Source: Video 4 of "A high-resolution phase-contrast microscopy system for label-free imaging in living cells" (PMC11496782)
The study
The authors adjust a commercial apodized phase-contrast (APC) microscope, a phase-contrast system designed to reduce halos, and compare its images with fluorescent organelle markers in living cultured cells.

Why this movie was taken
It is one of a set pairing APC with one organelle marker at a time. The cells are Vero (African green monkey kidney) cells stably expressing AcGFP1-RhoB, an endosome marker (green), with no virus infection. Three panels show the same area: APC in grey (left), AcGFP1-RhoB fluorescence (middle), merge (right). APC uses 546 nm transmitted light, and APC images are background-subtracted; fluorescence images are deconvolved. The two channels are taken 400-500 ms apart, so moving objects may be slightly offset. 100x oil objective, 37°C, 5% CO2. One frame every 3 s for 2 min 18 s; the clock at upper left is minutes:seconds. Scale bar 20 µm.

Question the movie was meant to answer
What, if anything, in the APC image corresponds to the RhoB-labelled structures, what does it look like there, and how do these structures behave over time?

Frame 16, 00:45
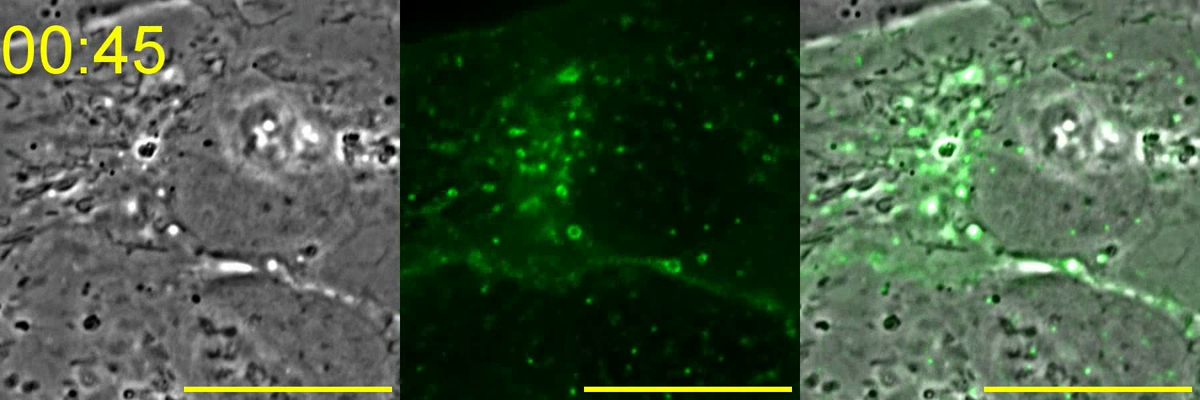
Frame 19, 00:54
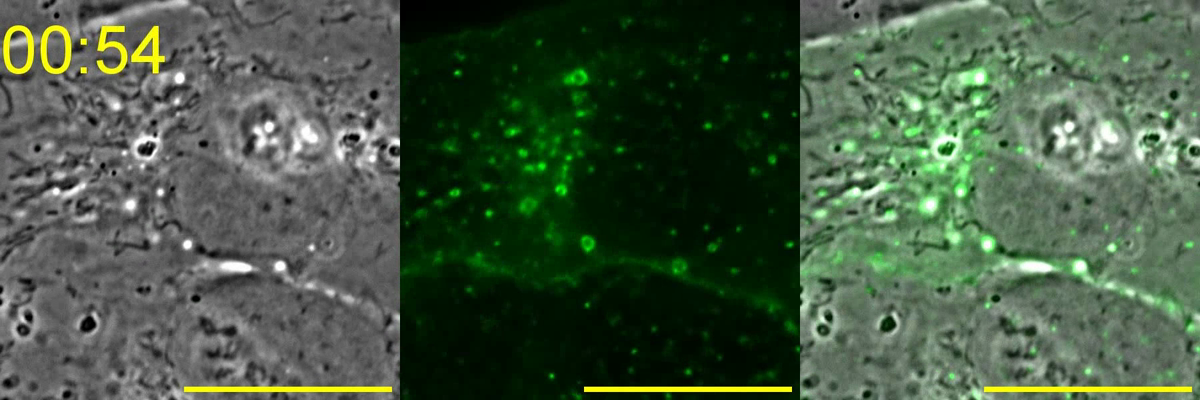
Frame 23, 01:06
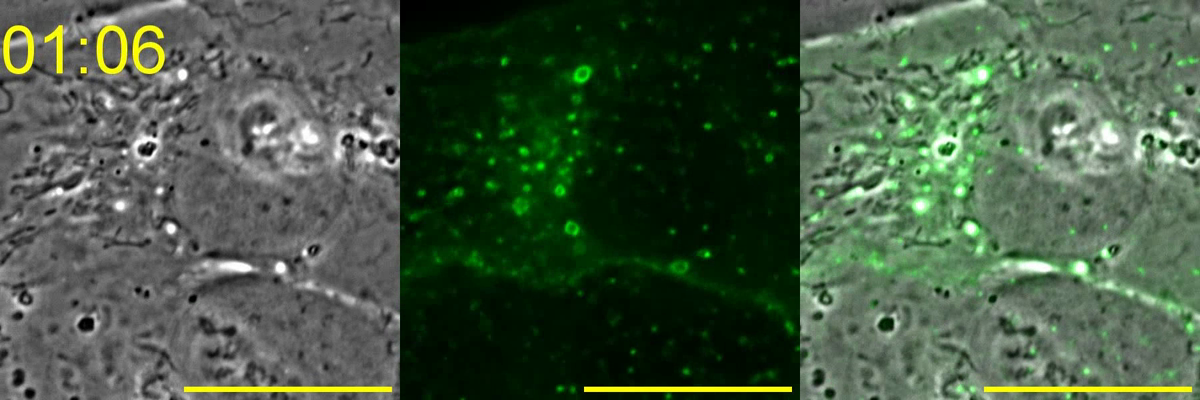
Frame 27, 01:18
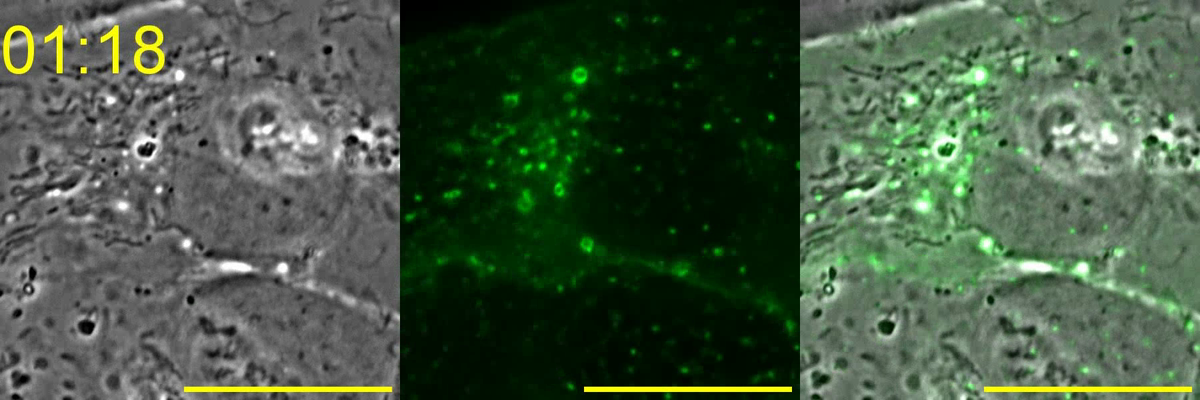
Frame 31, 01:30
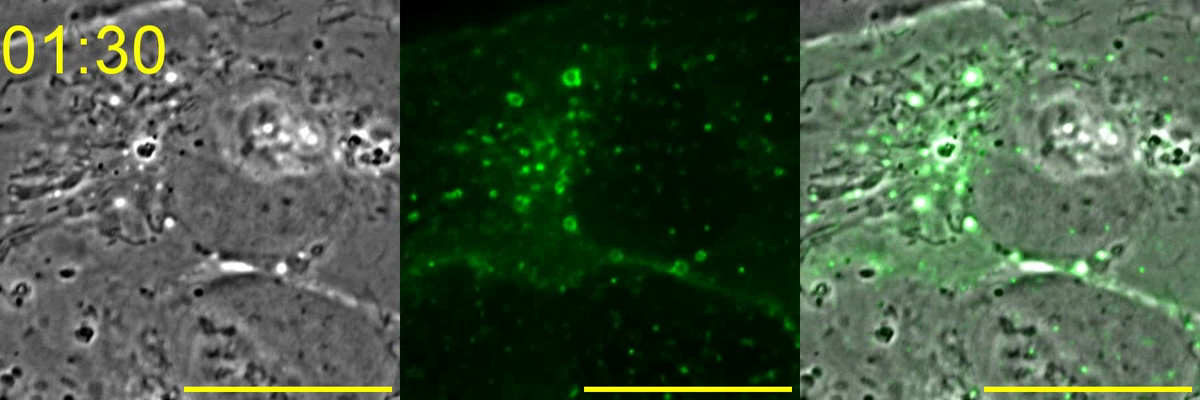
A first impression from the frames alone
The endosome and dark organelle exchange sides without separating. The RhoB endosome with its bright APC spot lies on the border-ring side of the dark organelle in many frames from 00:45, is on the other flank around 01:45-01:48, and is back on the first flank by 01:54, with the two staying about a micrometre apart through advances and retreats. Two cargoes queued on one track would not normally change order. An exchange of order while company persists favours a flexible contact that pivots, or one organelle rolling around the other, over simple co-travel. They also differ in sharpness at times, so passing at different depths is an alternative. The dark organelle sometimes looks hollow and sometimes solid, probably from focus.

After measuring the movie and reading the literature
Endosome briefly crosses a dark neighbour, then returns
In one pair in one cell, a labelled endosome meets a dark, unlabelled organelle, is within two micrometres of it in all 32 later frames, and twice appears on its far side for a moment before returning; a flat movie cannot show whether it rolled round its neighbour or passed above or below it.

What cannot be tested here comes first: whether the two organelles touch, at what depths they lie, and what the dark one is. The movie is one plane, one frame every 3 s, with one label.

What is seen is one pair in one cell. A RhoB endosome and a dark body arrive from opposite directions and become neighbours at 00:45. In all 32 following frames, 93 s, their centres are within 1.9 µm; in 25 or 26 of 32, depending on channel, within 1.3 µm. The endosome is clearly on the far side in 2 of 32 frames, at 01:18 and 01:45, in both phase and RhoB images. The first reader missed 01:18, and by 01:48 the endosome is already back. Just before 01:45 it is imaged directly over the dark disc. It may move 1 µm within half a second, so further crossings could be hidden.

Some measurements support coupling. Steps along the main axis correlate more than in any time shift (r 0.55 and 0.63 against at most 0.33), and without the hand-seeded frames r is 0.84 over 21 steps. The border ring follows neither.

Others count against a strong reading. Shifting one track in time gives almost the same mean distance, since both remain in a small territory. Spacing varies from about 0.7 to 1.9 µm. The dark body is defocused when crossed, suggesting passage in depth, but it is as faint in five uncrossed frames, so that clue is not specific. The endosome and dark body move in opposite directions at most crossing steps, which any exchange of sides would produce.

Video 2 offers a useful comparison. A small dark body moves round a touching pair of rings while remaining against it, and that pair swings at nearly fixed spacing. Rolling contact therefore seems possible in these cells, yet the RhoB pair is looser than that touching pair. Loose company, with brief passing over, under or round, is the best account; rolling in contact and shared confinement remain live.

The source text and figures opened describe organelle appearance, not this behaviour. The nearest paper opened reports cargo pairs travelling together for over two minutes, one reversing its orientation after a U-turn. What remains new is a single, undecided example involving a RhoB endosome.

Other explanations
1. Close contact that pivots or rolls (about 20%). FOR: company through side changes; correlated steps; in Video 2 a small dark body goes round a ring pair in contact, so rolling occurs in these cells. AGAINST: distance varies 0.69-1.87 µm, whereas the Video 2 ring pair held 0.70-0.74 µm over 23 frames while its axis swung about 51-120 degrees. That pair is a different organelle combination, so only a guide; tilt in depth can shorten but not lengthen a projected distance.

2. Independent organelles confined in one corridor and overlapping in projection (about 15%). FOR: time-shifted distances nearly match; crossings happen when the dark body is defocused. AGAINST: step correlation above every shift; no longer separation sampled in 93 s. Shared local flow could also give correlated steps; the nearest landmark, the border ring, does not follow, but it may lie outside such a flow.

3. Swap with another endosome: no comparable RhoB vesicle near in the crossing frames. Unlikely, not excluded at 3 s sampling.

4. Channel delay: the APC channel alone shows both crossings. Not the cause.

5. Halo taken for the spot: RhoB accompanies it in frames 27 and 34-36. Rejected there, but kept as the reason to discount frame 42.

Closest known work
Nearest: PMC10645962 (opened at passages). Label-free tracking of paired cargos over 130 s without separation, with stops and reversals; in one case relative orientation reversed after a U-turn and spacing varied up to about 350 nm, attributed to 3D motion of the trailing cargo. SAME: persistent company with changed orientation. DIFFERS: there front and rear order relative to travel was kept; here the endosome appears on the far side and returns within seconds, at larger spacing, with one partner a RhoB endosome. What is left as new is only this single example.

PMC12914761 (opened at passages): similar optics; endosome/lysosome-like structures contact condensates, some under 1 s, and organelles contact lipid droplets. No side exchange in passages read.

PMC11124685 (opened at passages): Rab5 on lipid droplets favours lysosome docking. A possible link only if the dark body is a droplet.

PMC11304332 (abstract only): rotation of single endosomes. PMC8186482 (abstract only): tethered late endocytic organelles.

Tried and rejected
An automated search for bright vesicles with dark neighbours was uninformative: nearly all mobile bright spots scored positive through halos and crowding. The first tracker misplaced the dark body at frame 28; corrected and the step test repeated without hand-seeded frames. Random time-shuffles ignore the smoothness of tracks, so circular shifts were added; the independent-frame rank p of 0.003 for defocus is replaced by 2/31 shifts. APC drift estimate of 2.65 px is not trusted as stage drift, GFP gave 0.75 px. Video 2 doublet tracking is used only to frame 23; later values change abruptly. Endosomes in one other sparse area of Video 4 (upper right, frames 32-47) showed no partner changing sides; the crowded left area was not scored.

